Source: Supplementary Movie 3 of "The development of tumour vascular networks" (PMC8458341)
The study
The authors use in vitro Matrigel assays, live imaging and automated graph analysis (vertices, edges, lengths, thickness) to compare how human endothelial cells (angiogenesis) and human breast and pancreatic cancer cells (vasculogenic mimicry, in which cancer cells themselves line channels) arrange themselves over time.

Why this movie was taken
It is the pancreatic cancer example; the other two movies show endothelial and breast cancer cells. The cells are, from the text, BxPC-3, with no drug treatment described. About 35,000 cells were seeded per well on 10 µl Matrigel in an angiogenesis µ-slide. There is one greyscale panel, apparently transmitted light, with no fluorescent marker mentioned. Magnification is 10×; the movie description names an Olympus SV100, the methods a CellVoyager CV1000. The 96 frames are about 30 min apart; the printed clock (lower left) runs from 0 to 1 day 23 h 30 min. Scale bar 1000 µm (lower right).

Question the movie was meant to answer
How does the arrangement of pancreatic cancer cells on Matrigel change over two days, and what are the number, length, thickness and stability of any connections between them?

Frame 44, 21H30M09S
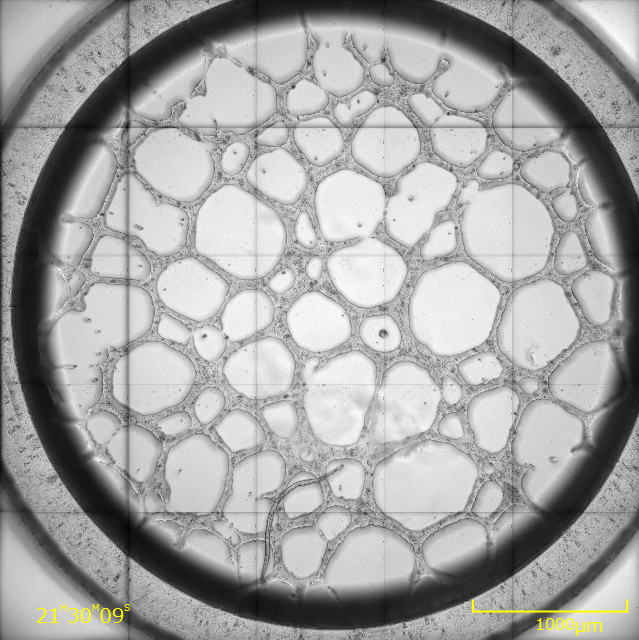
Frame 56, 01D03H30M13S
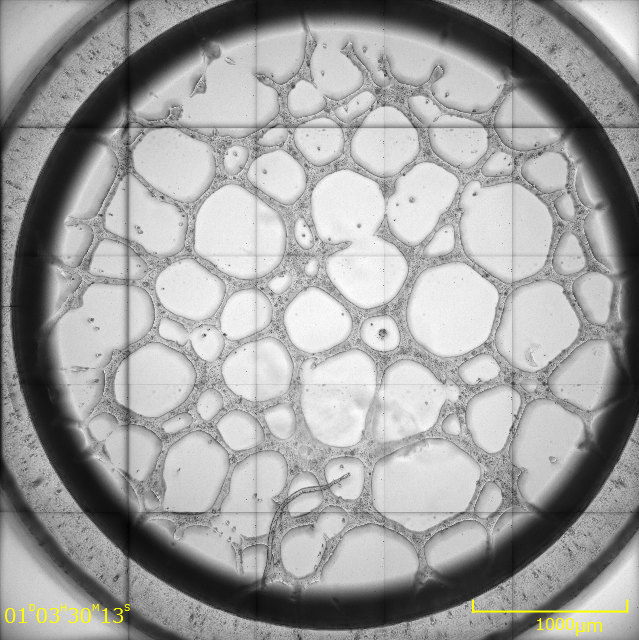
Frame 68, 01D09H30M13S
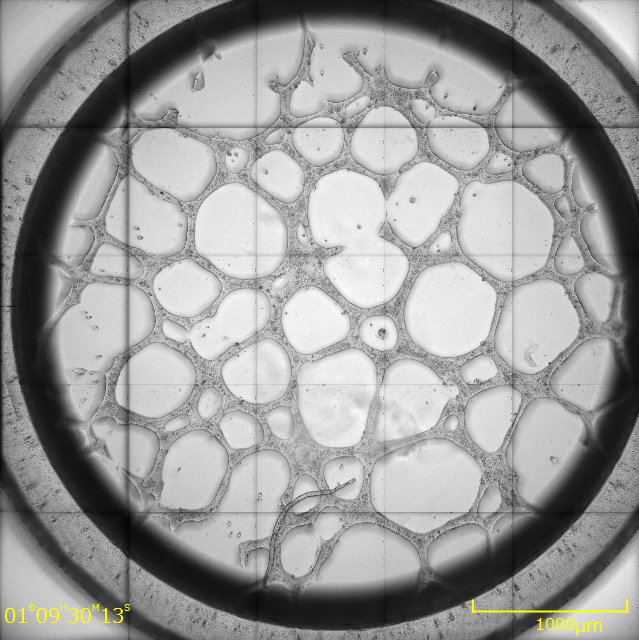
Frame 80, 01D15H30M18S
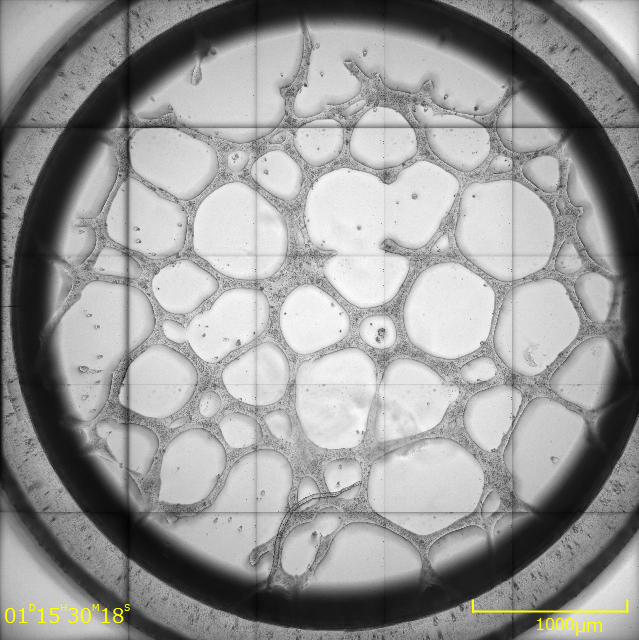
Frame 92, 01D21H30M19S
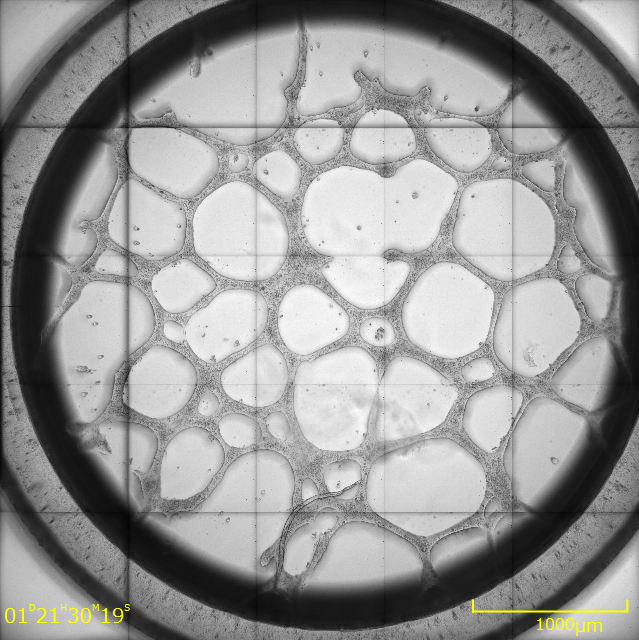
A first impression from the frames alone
Stranded remnants stay almost fixed while nearby tissue recoils, suggesting late slip over the gel. In the close-ups, one small dark remnant stays at nearly the same place from frame 33 to 96, including across the 36.5-37 h recoil, while tissue ends nearby move by 100 µm or more. A larger remnant nearer the recoiling cusps shifts only slightly, perhaps a couple of tens of µm, near the limit of these sheets. The remnants thus act as accidental markers of the gel surface. Inference: by this stage the tissue mostly slides over, or detaches from, a nearly stationary gel. The early ridge swing instead suggests the gel or embedded material was moving. A switch from moving gel to slip would separate the two opening mechanisms left open in the notes.

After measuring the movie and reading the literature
Stranded debris is not a fixed gel marker
When one strand of pancreatic cancer cells snapped, at least one of four nearby specks of debris clearly shifted with the recoiling tissue (about 23 µm) while others moved little, so the specks do not show that the tissue simply slides over a motionless gel.

The claim needs a marker of the gel itself, and this movie has none. What can be tested is whether stranded specks stay still when tissue recoils. They do not all stay still, and the evidence is thin in both directions.

The first reader is right that one small remnant, D, travels only about 14 µm over 31 hours, while nearby cusp tips travel well over 100 µm. But a thread between two clearings snaps between frames 74 and 75, and the larger speck C then moves about 23 µm up, well beyond its motion in other windows, on every tracker used. Speck A moves 9-10 µm up, clear as a one-frame jump but not on its poor template track. B moves mostly sideways on one tracker. D moves 6-7 µm down, within its noise. So 4 of 4 go the way of the cusp on their side, 3 of 4 exceed noise on some tracker, and 1 of 4 on all. Fixed marks in the same frames step 0.2 µm or less.

Several results go against reading this as simple coupling. Some tracks 670-1,070 µm away also shifted by 10 µm or more in the same window. At the second break, 2 of 3 usable specks show no step and the third has a poor track. A moves about 6 µm in the first frame while the tip close by moves about 39 µm, so thread ends slip or lift locally.

Yet the tip distance is a poor yardstick for slip. A freed thread shortens and rounds up; the tissue behind the upper tip moves 26-51 µm, and patches farther off do not move. C matches the nearby tissue patch. Specks level with a break may feel opposing pulls that cancel, an inference I could not test. The other two movies gave no usable case.

The proposed switch from moving gel to slip lacks its early half: the swinging 'ridge' is a fibre-like object carried with the cell layer.

The source passages and Figs 1 and 5 do not report this; Figs 2-4 were seen only as captions. PMC6834294 already reports, in the same assay and with carcinoma cells, that narrow clusters break and retract and that cells and local matrix move together. Bead work in endothelial networks shows limited elastic recovery, so little motion need not mean slip. Partial, uneven coupling on soft gel is the likeliest reading for this one break; the cause is untested.

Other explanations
1. Specks tied to tissue by unseen threads or thin residual matrix, deeper gel still. About 20%. For: C moves more than A although farther from the break, and has been displaced earlier. Against: specks on both sides move in matching directions. Not separable without beads.
2. Mostly late slip over a nearly stationary gel (first reader). About 15%. For: A and D move little; N1 and R1 show no step at the second break. Against: C's clear step; tip travel is largely thread shortening, not bulk tissue motion; A, D and N1 lie near the level of a break, where opposing pulls may cancel (inference).
3. Unrelated local drift of individual specks. About 7%. For: distant tracks shifted too. Against: C's sharp onset at the break.
4. Stage drift, tile stitching or tracking noise for the C step. About 2%. Against: fixed marks.
5. Fluid drag on loose debris. About 1%. Against: C's displacement persists to frame 96.
Early moving gel then late slip is not supported: the early 'ridge' is a discrete fibre-like object, probably lint, carried with the cell layer, so there is no demonstrated switch.

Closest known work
Nearest: PMC6834294 (opened by passages), 'Matrigel patterning reflects multicellular contractility'. In endothelial, fibroblast and two carcinoma lines, long narrow clusters 'eventually break and retract, letting the adjacent holes merge', and these rearrangements 'involve the co-movement of cells and the local ECM', from tracked matrix features; described as elastoplastic creep. Same: assay, carcinoma cells, hole merging, feature tracking. Left as new: only the speck steps at one late break in BxPC-3.
PMC6327038 (opened by passages): tracked beads show matrix recruitment in endothelial networks on Matrigel, with limited elastic recovery after lysis. Differs: endothelial cells, early hours, lysis instead of a natural break. Limited recovery would also let remnants move little without slip.
PMC4133044 (opened by passages): model and review of traction-driven networks; cites Vernon et al. 1992, not opened.

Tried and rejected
Automatic step search in all three movies: too strict; it kept 4 real tracks in the main movie and missed the visible C step, so its negatives do not count. Centroid tracking jumped onto tissue for B and others, template tracking for B and, apparently, N2; F failed on the template tracker (min NCC 0.06). Two specks just below the lower strand at the second break (low1, low2) moved about 20 µm down but already drifted about 10-12 µm per window, and low1 differs between trackers, so they are not counted. An endothelial candidate near frame 71 showed no clear break beside a sharp speck shift.

